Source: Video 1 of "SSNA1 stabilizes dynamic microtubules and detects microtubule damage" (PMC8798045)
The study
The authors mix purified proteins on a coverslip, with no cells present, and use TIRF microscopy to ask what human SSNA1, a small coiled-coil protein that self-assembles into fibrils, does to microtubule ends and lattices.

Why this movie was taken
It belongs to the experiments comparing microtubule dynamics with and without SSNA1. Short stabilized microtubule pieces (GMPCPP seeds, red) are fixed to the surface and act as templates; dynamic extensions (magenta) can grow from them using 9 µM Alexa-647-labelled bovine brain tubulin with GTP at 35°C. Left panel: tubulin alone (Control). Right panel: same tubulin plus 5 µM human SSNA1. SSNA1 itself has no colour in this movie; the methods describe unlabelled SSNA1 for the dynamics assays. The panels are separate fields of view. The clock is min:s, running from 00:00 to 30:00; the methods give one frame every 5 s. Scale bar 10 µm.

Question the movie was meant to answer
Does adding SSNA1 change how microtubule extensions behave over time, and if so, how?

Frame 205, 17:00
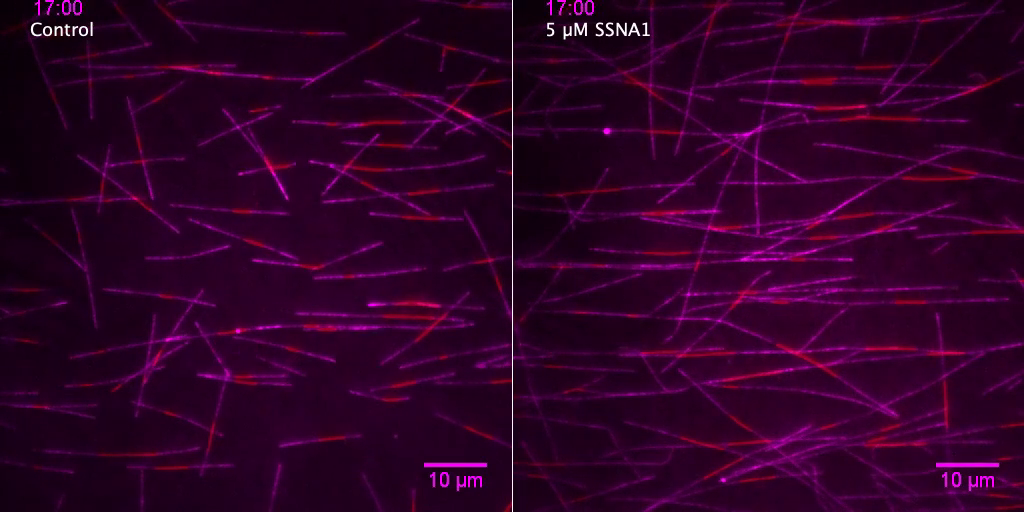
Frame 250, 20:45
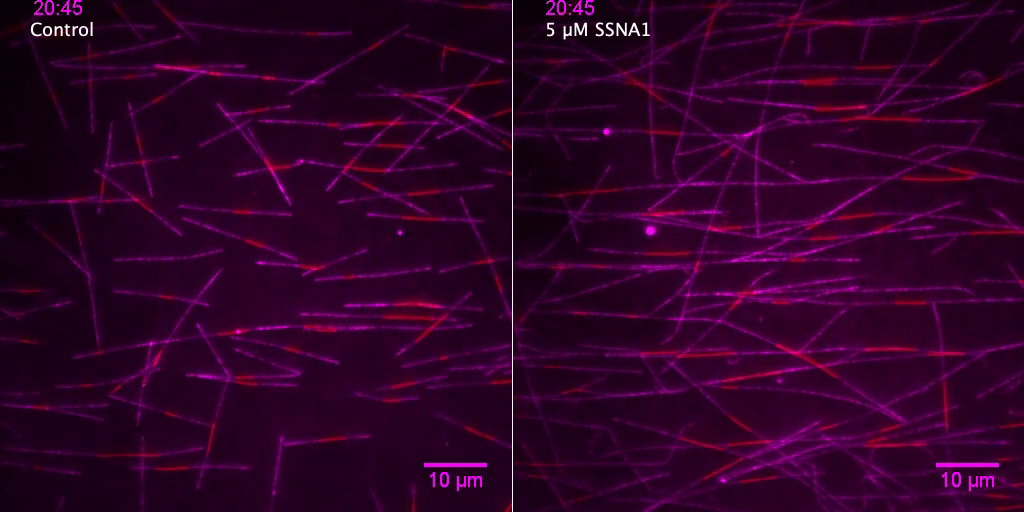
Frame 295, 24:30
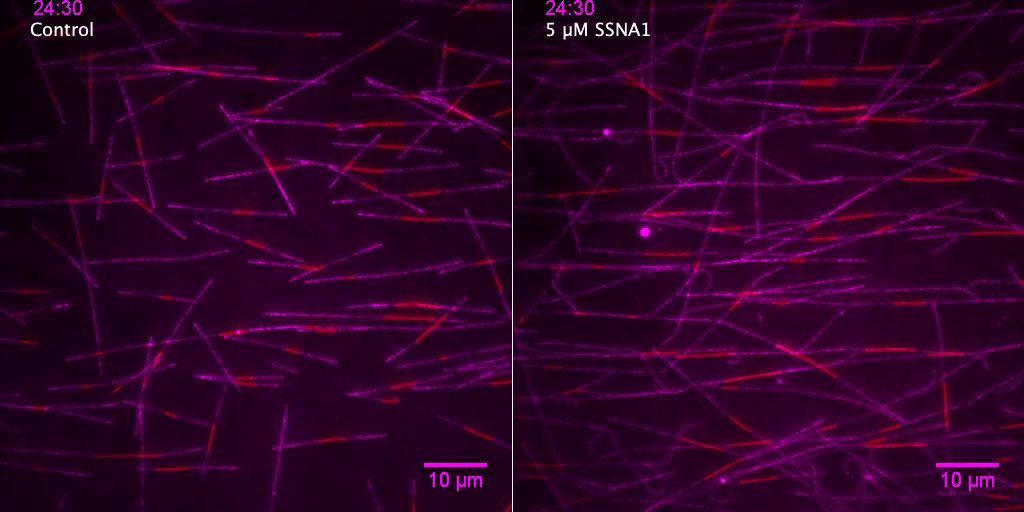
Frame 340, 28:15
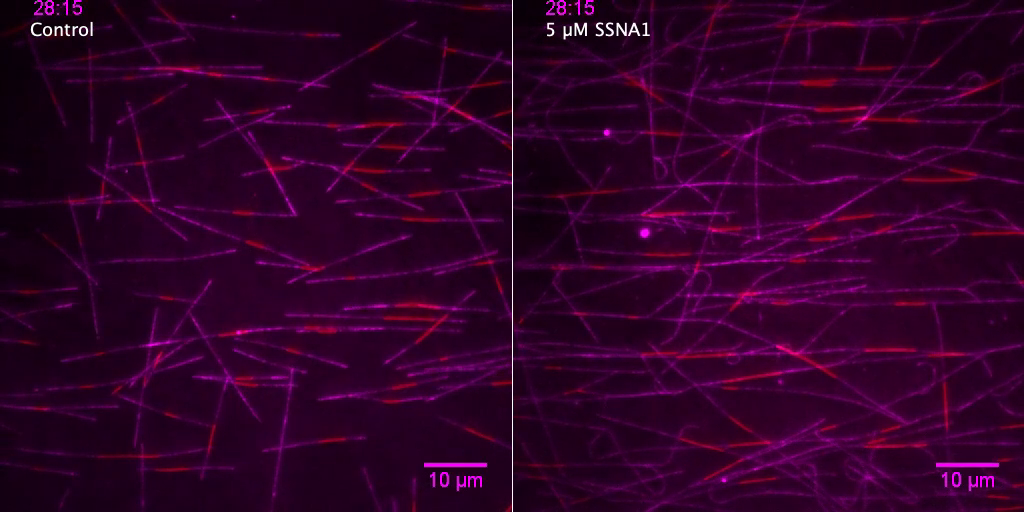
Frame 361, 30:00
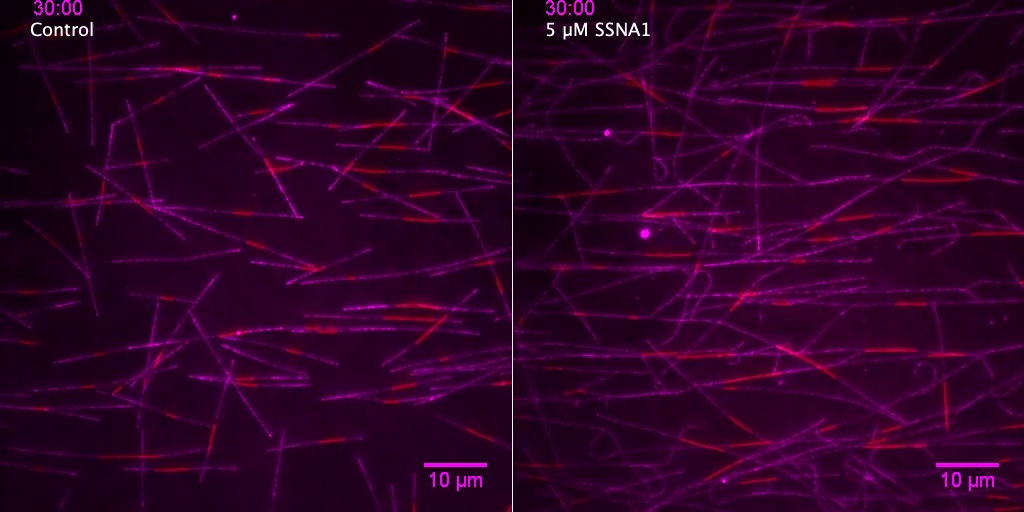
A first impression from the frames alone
Straight ends stop one by one and then hold without shrinking. Seen: extensions grow at about the control speed early. From about 15:00 ends drop out individually, and by 28:15 to 30:00 many straight tips hold position without visible loss. Established: an ordinary end that stops adding GTP-tubulin loses its cap and should shrink. Inference: SSNA1 separates pausing from catastrophe, perhaps by reaching a threshold density at each tip or along the lattice. One-by-one arrest fits this better than a global shortage of tubulin, which should slow every end together, although partial depletion is not excluded.

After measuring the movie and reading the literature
SSNA1 microtubule ends slow, stop and hold
With SSNA1 present, 15 of 19 traced microtubule ends slowed almost to a stop, at different times between about 14 and 23 minutes, and did not shrink back afterwards, which the source paper already reports and plots.

The cause of the stops cannot be tested on these files: that needs fresh tubulin, wash-out, or labelled SSNA1 on the same ends. A test of whether crossings stop ends was run and was too small to decide.

What is seen is clear. Control microtubules grow, collapse and regrow for 30 minutes: growth phases in 23 traced ends stay at 7.2-9.7 nm/s, with 83 losses of at least 0.87 µm in 589 growth-minutes. In SSNA1, 15 of 19 traced straight ends slow below 3 nm/s, with breaks at 14.5-23 min, median 19.5. Eleven of these 15 show a corner; four slow gradually. Afterwards none retracts more than 0.35 µm in 141 tip-minutes, and whole tracks contain one large loss in 392 tip-minutes. The ends were hand-picked, so this describes them and not every end. Some speak against a final stop: three (14, 21, 35) paused and then grew again, and two of the 15 (6 and 7) may have turned or resumed.

The interpretation holds in part. Growth arrest without collapse is well supported. Global tubulin shortage fits poorly, since some ends keep growing, background is flat, and shortage would not prevent collapse; polymer in solution was not measured, and the clustering of stops leaves a partial role possible. Video 2 repeats the behaviour in 7 of 8 ends. There, velocity falls as tip SSNA1 rises within 6 of 7 ends, but one goes the other way and elapsed time predicts velocity equally well. A fixed tip threshold is not supported: one end stopped at 12-17 units and another near 15, while a third still grew at 37-54. SSNA1 build-up as the cause is therefore inferred, mainly from the paper's own Fig 2.

One lead is left. By eye, 6 of 12 stop sites lie at another microtubule and one further end may turn along its neighbour, while three stop in open space. The field is crowded, scoring was not blinded, and the panel comparison yielded one control and three SSNA1 encounters, two of which were passes. It is a suggestion only.

The main finding belongs to the source paper. It reports slowdown with onset varying between microtubules, argues from this against tubulin sequestration, and plots single ends that plateau and hold. CSPP1 and CP110 give related pausing with suppressed shrinkage. The observation is real and already published with this movie.

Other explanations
1. Meeting another microtubule stops the end. The needed test, pass/stop/shrink at crossings in both panels, was run and had no power: 1 control encounter (shrank) and 3 in SSNA1 (2 passed, 1 stopped). Probability about 0.25 that it sets the final position of a large minority of stops; under 0.1 that it explains the whole effect. For: by eye, 6 of 12 stop sites viewed (ends 5, 7, 8, 10, 30, 35) lie at another microtubule, plus end 6 which may turn; automatic score 4 of 16, chance 2.4 as computed, about 0.6 if two ends with self-triggered scores are dropped. Against: ends 4, 11 and 21 stop in open space; end 7 passed earlier crossings; end 30's neighbour passes the same line; the field is crowded.
2. Global tubulin shortage. About 0.1 as main cause. For: stops cluster within 9 min and medians fall smoothly; freshly laid lattice dims from about 47 to 36 units, but control also falls to 35. Against: background flat (33.4 to 32.4; a weak proxy); some ends keep growing; shortage alone would not prevent collapse; same argument in the paper. Polymer in solution was not measured.
3. Ends leave the line by curling or turning. True for some (end 2, perhaps 6); rejected by eye for 4, 10, 11 and 30.
4. Bleaching hides growth. Under 0.05: control ends fade similarly yet visibly grow throughout.

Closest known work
PMC8798045 (source, opened): same effect, same tubulin and 5 µM SSNA1, same asynchrony argument; it says slowdown rather than arrest. Nothing in the main finding is left as new. PMC9948759 (CSPP1, opened in passages): centrosome/cilia protein that accumulates at ends, suppresses shrinkage and induces pauses, about 95% followed by growth; differs in nanomolar dose, luminal site and pauses that resume. PMC11756378 (CP110, opened in passages): blocks plus ends and inhibits depolymerisation; differs as a tip cap of a few molecules. PMC5383399 (KIF21B pausing) and PMC6035287 (CLASP suppresses catastrophes, including at barriers): abstracts only.

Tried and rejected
Panel-wide gain/loss counts mix curling and sideways motion with shrinkage. First tracing failed on crossed lines and was redone; ends 9, 12, 17, 20 and 37 left out. First Video 2 velocities used a wrong pixel size and were discarded. The corrected run still held bins corrupted by neighbouring objects (negative tip signals in d and k); a check repeats the correlation to arrest without them, which removed my earlier claim that time predicts velocity better than tip SSNA1. Automatic obstacle score confused by own neighbours. Crossing-outcome test underpowered. Early speed vs stop time (rho -0.72) not used because track windows start at different times.

